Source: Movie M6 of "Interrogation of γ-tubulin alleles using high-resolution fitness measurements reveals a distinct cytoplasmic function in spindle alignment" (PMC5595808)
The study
The authors compare budding yeast strains carrying point mutations in γ-tubulin, using genetic interaction screens and live imaging of the mitotic spindle. In γtub-Y362E, tyrosine 362, a residue phosphorylated in living cells, is replaced by glutamic acid, which adds a negative charge to mimic constant phosphorylation.

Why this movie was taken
It belongs to a set of γtub-Y362E movies (M6–M9), cited beside a wild-type set (M2–M5), in which pre-anaphase spindles are tracked in single cells. The two spindle pole bodies carry Spc42-Cerulean and appear as bright spots. Red and green circles mark the two tracked poles; which colour is the old or new pole is not stated. The magenta line is probably the hand-drawn bud neck, but no legend confirms this. Spinning-disk confocal Z-stacks were taken every 10 s for ten minutes at 25 °C; the printed clock runs from 10 to 610 s. Single panel, no scale bar; the spindle length of this cell is not stated.

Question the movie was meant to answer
How do the two spindle poles move relative to each other and to the bud neck over ten minutes in a γtub-Y362E cell?

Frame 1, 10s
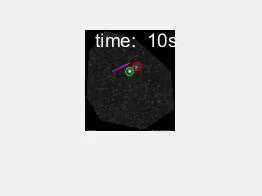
A budding yeast cell holds a short bipolar spindle that lies beside the presumed bud neck but is not yet aligned through it. Two separate Spc42-Cerulean spots mark the spindle pole bodies, which are embedded in the nuclear envelope. Both lie close together on the larger, probably mother, side of the neck line, and the axis joining them runs nearly parallel to that line rather than across it. This fits a pre-anaphase spindle.

At each pole, γ-tubulin complexes nucleate nuclear microtubules that build the spindle and cytoplasmic microtubules that reach the cortex. In wild-type yeast, Kar9 with actin-based myosin transport, and then cortical dynein, pull on cytoplasmic microtubules to bring the spindle to the neck and orient it, usually with the old pole toward the bud. Kinesin-5 motors push the poles apart, while kinesin-14 and tension from attached chromosomes oppose them.

The Y362E mutation puts a negative charge on γ-tubulin's C-terminal region, so it may alter microtubule organisation or dynamics on either side of the envelope. Tracking the poles tests whether spindle length and positioning change; microtubules themselves are unlabelled. One pole is brighter, but that could reflect Spc42 content, fluorophore maturation or depth, so it does not identify the old pole.

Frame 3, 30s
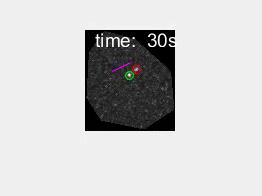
The spindle backs away from the presumed neck, deeper into the probable mother compartment, while staying short. The brighter pole makes most of its move in the first 10 s and the dimmer pole mostly follows in the second, so the spindle swings to a steeper angle to the neck and then partly swings back. It has not aligned through the neck. The projected pole separation changes little, which fits a pre-anaphase spindle whose outward and inward forces remain roughly balanced.

Because both poles shift the same way, the force probably acts on the whole spindle and nucleus through cytoplasmic microtubules. Dynein pulling from the mother cortex, a microtubule pushing against the neck or bud cortex, or a lapse in bud-directed pull could each do this. Movement of the cell beneath a fixed neck line is also possible, and one excursion cannot be attributed to Y362E. The background brightens along with the poles, so the brighter spots do not show Spc42 recruitment.

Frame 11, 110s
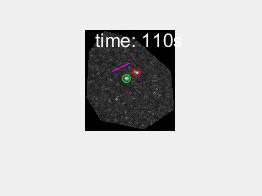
The spindle stretches while turning parallel to the presumed neck, then tilts and finally draws back without crossing it. Projected pole separation grows by nearly half between 30 and 60 s, almost all of it by 50 s and mainly because the brighter pole slides along the neck, away from its partner. It then plateaus until 100 s and falls by about a fifth by 110 s. A plateau followed by shortening argues against anaphase, in which elongation would normally continue. Kinesin-5 sliding opposed by chromosome tension and kinesin-14 could produce this, but so could the spindle tilting into and out of the image plane.

The poles also move differently. At 40–50 s the brighter pole comes back to about the same distance from the neck as its partner, leaving the axis within about 5° of parallel. From 60 to 100 s it lies deeper in the probable mother while the other pole edges closer to the neck, around 70–80 s, so the axis tilts to nearly 20°. In the last 10 s the neck-side pole backs off and the axis returns almost parallel. Probably its bud-directed cytoplasmic microtubules lost their grip or shortened, or an opposing pull won. Whether Y362E weakens such attachments cannot be judged from one cell.

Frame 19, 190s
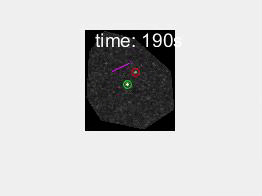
The spindle first pivots and then re-extends, still wholly in the probable mother. From 110 to 140 s its projected length barely changes while the inner pole retreats from the neck and the neck-side pole shifts toward the neck's midline, so the axis swings from nearly parallel to clearly oblique, about 35°. It partly swings back by 160 s and is oblique again by 180 s. Even then its axis points past the neck's edge, not through the opening.

Rotation at near-constant length fits cytoplasmic microtubules exerting different forces on the two poles, probably a mother-side pull on the inner pole, though pushing is possible.

Between about 150 and 190 s the poles separate by roughly a third, returning only to about the 60–100 s plateau. This favours fluctuation around a pre-anaphase length over anaphase onset, although tilt could contribute. The neck-side pole matches or outshines its partner around 150–160 s, then dims, so brightness cannot identify pole age.

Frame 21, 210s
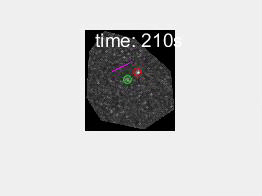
The spindle loses its oblique tilt and swings back almost parallel to the presumed neck, staying wholly in the probable mother. The inner pole does most of this, moving about a quarter closer to the neck, mainly by 200 s. The neck-side pole keeps its distance from the neck and slides slightly farther past its edge. Moving one pole toward the neck therefore turns the spindle away from alignment instead of inserting it.

Probably the mother-side pull on the inner pole lapsed, or its cytoplasmic microtubules were drawn neckward. Recoil of the nucleus is also possible. Similar near-parallel poses at 10 and 110 s suggest orientation is not being held stably, but one cell cannot tie this to Y362E.

Projected length falls by roughly 15%, again arguing against sustained anaphase elongation, although tilt may contribute. The poles swap relative brightness by 210 s, too quickly for likely Spc42 turnover; the fainter inner pole makes its final position less certain.

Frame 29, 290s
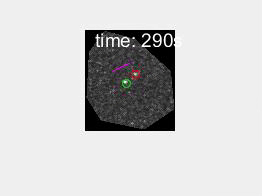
The spindle keeps wobbling at near-constant length in the probable mother, failing to enter the neck. At 240–250 s it lies essentially parallel to the neck, with both poles about equally far from it. By 270 s the inner pole has dropped back into the mother while the neck-side pole slides inward along the neck, so the axis turns oblique by more than 20°. The tilt eases at 280 s and partly returns by 290 s, but the axis still points past the neck's edge.

Opposite pole movements at steady separation fit cytoplasmic microtubules turning the whole spindle, perhaps through a renewed mother-side pull on the inner pole. Rotation of the nucleus or pushing at the cortex could do the same. The repeated returns suggest that no lasting bud-directed attachment is winning.

Projected length varies by only about a tenth, consistent with a pre-anaphase force balance. From about 220 s the tracking markers sit where the Spc42-Cerulean spots appear one frame later, so the spots set the timing here. Allowing for that offset, spots and markers agree on the swings, though none can be assigned to Y362E.

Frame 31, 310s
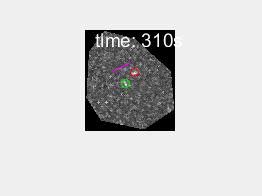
The spindle turns more oblique and then lengthens slightly, with the neck-side pole now moving toward the presumed neck. In the first 10 s the axis steepens at nearly constant projected length, mostly because the inner pole shifts away from the neck. By 310 s the neck-side pole has moved closer to the neck while the inner pole holds its deeper position, and the pole separation is about a tenth greater than at 290 s.

A bud-directed pull on the neck-side pole's cytoplasmic microtubules could produce this, with the inner pole resisting from the mother side; a brief excess of kinesin-5 sliding, or tilt back into the image plane, could also lengthen the projection. The gain is within the range of earlier fluctuations, so anaphase is not indicated. The spindle remains in the probable mother, and its axis still points past the neck's edge. The background also rises, making the pole positions less certain.

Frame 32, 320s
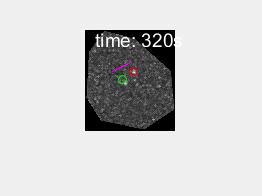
The spindle holds its oblique pose in the probable mother, and no clear pivot occurs in these 10 s. The inner pole's tracking marker jumps toward the neck, which taken literally would be a swing back toward parallel. The Spc42-Cerulean spot, however, stays at that marker's deeper edge, where the inner pole was at 310 s, and the markers have been running about one frame ahead of the spots since about 220 s. The marker's jump therefore does not describe the pole in this frame.

By the spots, both poles have edged only slightly neckward together, the axis stays almost 30° from the neck, and the projected separation is unchanged.

The spindle thus keeps the slight extension reached at 310 s, with neither further lengthening nor neck entry. Opposing forces on the cytoplasmic microtubules are probably near balance for the moment, while the nuclear spindle keeps its pre-anaphase length.

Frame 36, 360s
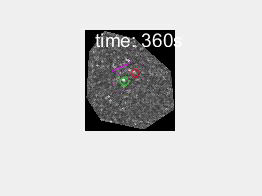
The spindle swings to a shallower tilt in the probable mother, then largely holds its orientation and length. Between 320 and 330 s the inner pole moves neckward by about a third of a spindle length while its partner moves little, so the tilt falls from nearly 30° to about 15°. Both Spc42-Cerulean spots are clear at 330 s, so this is a real pivot. Probably the mother-side pull on the inner pole eased, or its cytoplasmic microtubules were drawn neckward; nuclear rotation could look the same.

About half of the lost tilt returns by 340 s, and from 340 to 350 s the poles barely move. Pole separation stays within about a tenth throughout, so forces along the spindle appear balanced. Without sustained elongation or neck entry, a pre-anaphase state still fits.

By 360 s both markers sit farther from the neck, but they still run a frame ahead. The inner spot has not moved, and the neck-side pole is lost in raised background, so no retreat is shown yet.

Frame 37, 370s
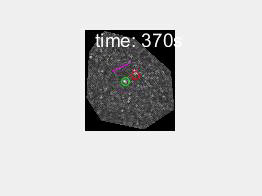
The spindle stays short and tilted in the probable mother and shifts slightly deeper as a unit. The inner pole is a clear Spc42-Cerulean spot, a little more than a tenth of a spindle length farther from the neck than at 360 s. The neck-side pole reappears as a fainter spot at its marker's neckward edge, and that spot also lies farther from the neck than the pole did at 350 s, when it was last clear, by roughly a fifth of a spindle length. The slight offset from its marker fits the one-frame lead of the markers.

Because both poles moved the same way, the force probably acted on the whole nucleus, through a mother-side pull or pushing by cytoplasmic microtubules; nuclear drift could look the same.

By the spots, pole separation is almost unchanged and the axis flattens only slightly, to about 13° from the neck. The shorter spacing between the newest markers is not yet present in the spots. Pre-anaphase still fits.

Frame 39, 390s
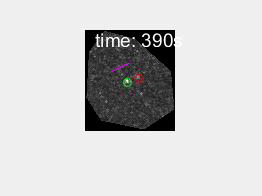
The spindle turns until it lies parallel to the presumed neck, still wholly in the probable mother. The inner pole, a clear Spc42-Cerulean spot, barely changes its distance from the neck and slips outward along it by about a sixth of a spindle length. The former neck-side pole does most of the turning, ending as far from the neck as its partner. Its retreat is about a third of a spindle length and mostly comes after 380 s. This pole is faint, but its spots follow the marker positions with the same short delay as before, which supports the move.

Projected pole separation falls by about a tenth, within the usual fluctuation, so forces within the spindle still fit a pre-anaphase balance. Cytoplasmic microtubules on the former neck-side pole probably lost bud-directed pull, or were pulled or pushed mother-ward; nuclear rotation is also possible. This is another return to the parallel pose, now with the spindle farther from the neck, but one cell cannot link it to Y362E.

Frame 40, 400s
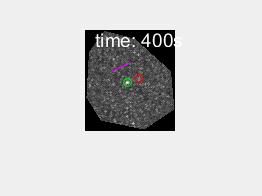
The spindle holds its near-parallel pose and settles slightly deeper in the probable mother, with no pivot, elongation or return toward the presumed neck in these 10 s. The inner pole remains a compact, bright Spc42-Cerulean spot, about a tenth of a spindle length farther from the neck than at 390 s. The partner's spot is almost lost in the raised background, but what remains lies deeper by a similar amount, and its dimming does not show Spc42 loss.

Both poles are now about as deep as each other, and the spindle as a whole is farther from the neck than in any earlier frame. The retreat seen by 390 s has therefore not rebounded, which makes a single-frame error less likely, though the faint pole limits that support. The shared shift fits a weak mother-side pull on the whole nucleus, or nuclear drift, with no bud-directed pull winning. Steady pole separation still fits a pre-anaphase spindle.

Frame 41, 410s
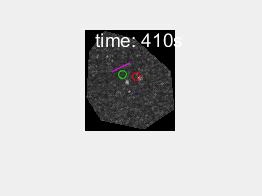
The spindle stays near-parallel and deep in the probable mother, because the visible Spc42-Cerulean spots hardly move. The inner pole remains as a spot almost exactly where it was at 400 s. Its partner, now clearer against the darker background, lies close to where its faint spot was then. This supports the earlier placement of the faint pole and the retreat seen by 390 s. Spot separation changes by no more than about a tenth, still fitting a pre-anaphase spindle.

The tracking markers tell a different story. The inner pole's marker jumps about two-thirds of a spindle length, to just beside the presumed neck, and the partner's shifts about a quarter. No spot is visible inside the inner pole's marker. Because the markers have run about one frame ahead of the spots since about 220 s, this jump does not describe the poles in this frame, but it need not be a tracking error. For now the poles show no bud-directed pull; cytoplasmic microtubule forces are probably near balance.

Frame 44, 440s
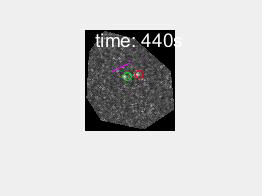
The spindle makes a brief excursion toward the presumed neck, then starts to fall back without entering it. Between 410 and 420 s the inner pole's Spc42-Cerulean spot swings neckward by about two-thirds of a spindle length, and its partner follows by less. The axis turns through roughly 25–30° and the former inner pole becomes the one nearer the neck. The deep spots are gone, so this is a real move.

Both poles are closest to the neck at 430 s, when the leading pole is about 40% of a spindle length from it. The axis still points past the neck's far edge. By 440 s the leading pole has retreated while its partner stays at nearly the same distance and slides outward, and the tilt falls from about 30° to 13°.

The reversal of which pole leads suggests a transient bud-directed pull on the other pole's cytoplasmic microtubules, then lost or outcompeted, though nuclear rotation is possible. Pole separation shows no lasting change through the excursion, so the whole spindle was moved and turned and anaphase elongation is not indicated.

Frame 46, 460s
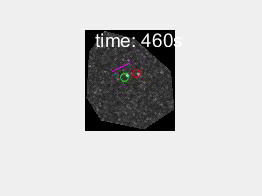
The spindle stays oblique and shortens slightly, sliding a little past the neck's midline without approaching the opening. The leading pole, formerly the inner one, moves outward along the presumed neck by about a quarter of a spindle length, mostly by 450 s. Its partner retreats slightly from the neck by 450 s and then stays at about the same distance. The axis remains 13–19° from the neck, with the leading pole still nearer it.

Pole separation falls by roughly 15–20% from 440 to 460 s. Reduced kinesin-5 sliding or stronger inward tension could draw the poles together, though tilt out of the image plane could look the same. Either way, anaphase elongation is not under way.

Because the shortening comes mainly from the leading pole moving toward its partner, lateral forces on its cytoplasmic microtubules may also contribute. By 460 s the newest markers place the spindle nearly parallel to the neck, but they still run a frame ahead, and the Spc42-Cerulean spots do not show that pivot.

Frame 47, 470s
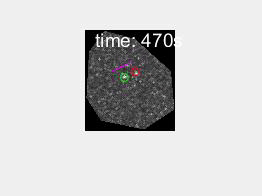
The spindle pivots into a nearly parallel, sideways pose beside the presumed neck, still wholly in the probable mother. In these 10 s the leading pole slides along the neck by about a quarter of a spindle length until it faces the neck's midline, where its Spc42-Cerulean spot is clear. Its partner moves neckward by a little over a tenth. The tilt falls from nearly 20° to about 5°, and the two poles are now almost equally far from the neck.

Pole separation grows by about a tenth, undoing part of the recent shortening, so pre-anaphase fluctuation still fits. Cytoplasmic microtubules probably drew the lagging pole neckward, though this pole lies past the neck's edge; nuclear rotation or tilt could contribute.

Reaching the neck's midline while lying sideways to it is positioning without alignment, as if no bud-directed attachment to one pole dominates. The partner's marker sits slightly nearer the neck than its spot, a small step the spots do not yet show.

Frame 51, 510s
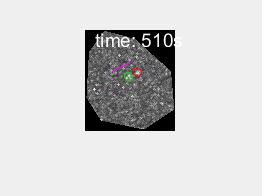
The spindle shortens and slides sideways past the edge of the presumed neck, staying nearly parallel to it and wholly in the probable mother. Pole separation holds steady until 490 s, then falls to about three-quarters of its 470 s value by 510 s. The pole that faced the neck's midline accounts for most of this, moving outward toward its partner by about 40% of a spindle length, while the partner shifts only slightly outward. Its Spc42-Cerulean spot is lost at 500 s, but both spots are visible at 510 s and support the closer spacing.

Reduced kinesin-5 sliding, or stronger inward force from chromosome tension and kinesin-14, could draw the poles together; tilt out of the image plane could look the same. Either way, anaphase elongation is not under way.

The partner steps neckward at 480 s but has reversed by 490 s. The spindle has also lost its midline position, probably because lateral cytoplasmic microtubule forces or nuclear drift outweighed any bud-directed attachment.

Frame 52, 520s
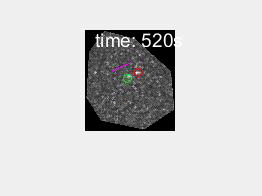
The spindle stays short and nearly parallel to the presumed neck, still in the probable mother. The Spc42-Cerulean spots are about as far apart as at 510 s, and neither pole has clearly moved: the partner is a bright spot inside its marker, and the other is a faint spot at the neckward edge of its own, almost where it was 10 s earlier.

The markers instead show pole separation growing by roughly 40%, mostly because the pole nearer the neck's midline moves away from its partner and slightly deeper. The markers still run ahead of the spots, so this stretch does not describe the poles in this frame.

The shortening by 510 s has therefore not reversed yet. A brief excess of inward tension over kinesin-5 sliding, or a spindle still tilted out of the image plane, would explain the short projection. Even a full re-extension would only restore the earlier pre-anaphase length, so anaphase onset is not indicated.

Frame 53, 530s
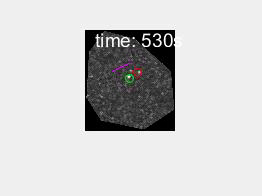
The spindle remains short, parallel to the presumed neck and in the probable mother, and begins a small re-extension. The partner pole's Spc42-Cerulean spot has moved slightly farther past the neck's edge, so the visible spots are roughly 15% farther apart. The pole nearer the neck's midline has a clear spot that has hardly moved and has not taken up the deeper position its marker held at 520 s.

That does not make the 520 s marker an error. The markers run ahead of the spots, and this pole's spot still fits its 510 s marker, so its lead may now be two frames. The newest markers draw together by about a quarter, and the spots do not show that either.

Small outward steps fit kinesin-5 sliding balanced against chromosome tension and kinesin-14, though tilt or localisation noise could account for a change this small. It indicates neither sustained anaphase elongation nor a bud-directed pull that aligns the spindle.

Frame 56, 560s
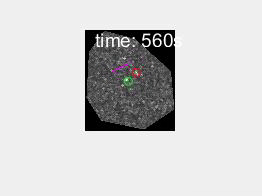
The spindle shifts back toward the neck's midline and turns slightly oblique in the probable mother, without nearing the opening. By 560 s both Spc42-Cerulean spots lie roughly a quarter of a spindle length closer to the midline than at 530 s. The midline-side pole also slips deeper by about an eighth of a spindle length, already by 550 s, while its partner moves marginally neckward, so the axis tilts by about 10°.

Pole separation is at most a tenth greater than at 530 s. The midline-side pole is too faint at 540 s, and its partner at 550 s, for length to be measured in between, so a brief stretch could have been missed. The markers now run about two frames ahead of the spots and cannot fill these gaps frame by frame.

Two poles shifting the same way along the neck suggest a lateral cytoplasmic microtubule force on the whole nucleus, and a mother-side pull on the deeper pole could add the tilt; nuclear drift or rotation is also possible. The modest length change still fits a pre-anaphase spindle, and bud-directed alignment has not been achieved.

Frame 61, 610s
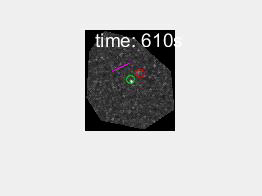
The spindle turns clearly oblique, then slides sideways past the edge of the presumed neck, staying short and in the probable mother. By 580 s the deeper pole has dropped farther into the mother by about a quarter of a spindle length while its partner stays at the same distance, raising the tilt from about 10° to nearly 30°. By 590 s the deeper pole has also moved outward along the neck by about a quarter of a spindle length, and its partner shifts outward by somewhat less. Clear Spc42-Cerulean spots at 600 s support these positions.

The turn fits a mother-side pull on the deeper pole's cytoplasmic microtubules; the shared outward slide suggests a lateral force on the whole nucleus, though nuclear rotation or drift is possible. Pole separation dips at 590 s, when one pole is faint, and recovers by 600 s, so sustained shortening or elongation is not shown.

At 610 s the spots still hold the oblique pose. The markers swing nearly parallel, but they run ahead of the spots and, with no later frame, that turn stays unconfirmed.

Over ten minutes this cell kept a fluctuating, pre-anaphase-like spindle that never entered or aligned through the neck. That fits unstable bud-directed attachment, but one cell cannot tie it to Y362E.

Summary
In budding yeast, spindle pole bodies sit in the nuclear envelope. Their nuclear microtubules set pole separation, while cytoplasmic microtubules position the nucleus, normally through Kar9–myosin transport and then dynein. Here only the poles, marked by Spc42-Cerulean, are visible.

The spindle began short, close to the presumed neck and almost parallel to it. It backed into the probable mother by 30 s, and pole separation grew by nearly half between 30 and 60 s. Thereafter separation fluctuated without sustained elongation, as expected before anaphase, and was shortest at 510–520 s; tilt affects projected length. The axis swung oblique around 140, 180–190, 270, 300–320 and 580–610 s, but returned near parallel at about 40–50, 110, 240–250, 390–410 and 470–530 s. After reaching its deepest position at 400–410 s, the spindle swung toward the neck at 420–430 s, then retreated. By 470–480 s it lay sideways near the neck, then slid past its edge and ended oblique and deeper. Shifting cytoplasmic microtubule forces probably drove these movements, with kinesin-5 sliding opposed by inward tension inside the nucleus.

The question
The movie answers the descriptive question for this cell. The poles moved sometimes together, as in the early retreat (10–30 s) and the late sideways slide (580–600 s), and sometimes separately, pivoting the spindle (110–140, 250–270, 320–330 s). Which pole lay nearer the neck changed at 420 s. Neither pole entered the neck, and the projected axis never pointed through it in any frame; its tilt from the neck line was typically about 15° and never much above 30°.

From about 220 s the tracking markers run one frame ahead of the Spc42 spots, and two frames ahead from about 530 s. The companion movies show the same growing offset, so it is a display mismatch and not tracking error. The spots set the times given here, which are uncertain by 10–20 s in the second part. The last two marker positions, including the final turn toward parallel, cannot be checked against spots.

In the four companion wild-type movies (M2–M5), three spindles were steeply tilted to the neck line, about 60–65° on average, and pointed through it in 8 to nearly all of 61 frames. The fourth (M2) resembled this cell, at about 23° and three frames. The contrast is suggestive, but with chosen single cells, projected positions, unstated pole age and a presumed neck line, an effect of Y362E cannot be judged here.

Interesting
1. The spindle repeatedly returned to lie parallel to the neck. This could be a favoured pose when neither pole has a dominant bud-directed attachment, or a constraint from nuclear or cell shape. The returns are well supported, their cause is not. Compare three-dimensional pole angles across many wild-type and mutant cells, with labelled microtubules.

2. Position and orientation seemed uncoupled: at 470–480 s one pole faced the neck's midline while the spindle stayed sideways. Perhaps both poles had bud-directed attachments, or neither kept one. Confidence is moderate. Image Kar9 and dynein with microtubules, and sever single cytoplasmic microtubules by laser.

3. The former inner pole crossed two-thirds of a spindle length toward the neck between 410 and 420 s, led briefly, then retreated. Bud-directed pull may have switched between poles, or one attachment may have failed to last. In other work, stable alignment followed persistent Kar9 residence in the bud more closely than Kar9 asymmetry (PMC7895971). The move is well supported, the mechanism is speculative. Mark old poles with a slow-maturing Spc42 tag and follow Kar9 in wild-type, Y362E and non-phosphorylatable Y362F cells.

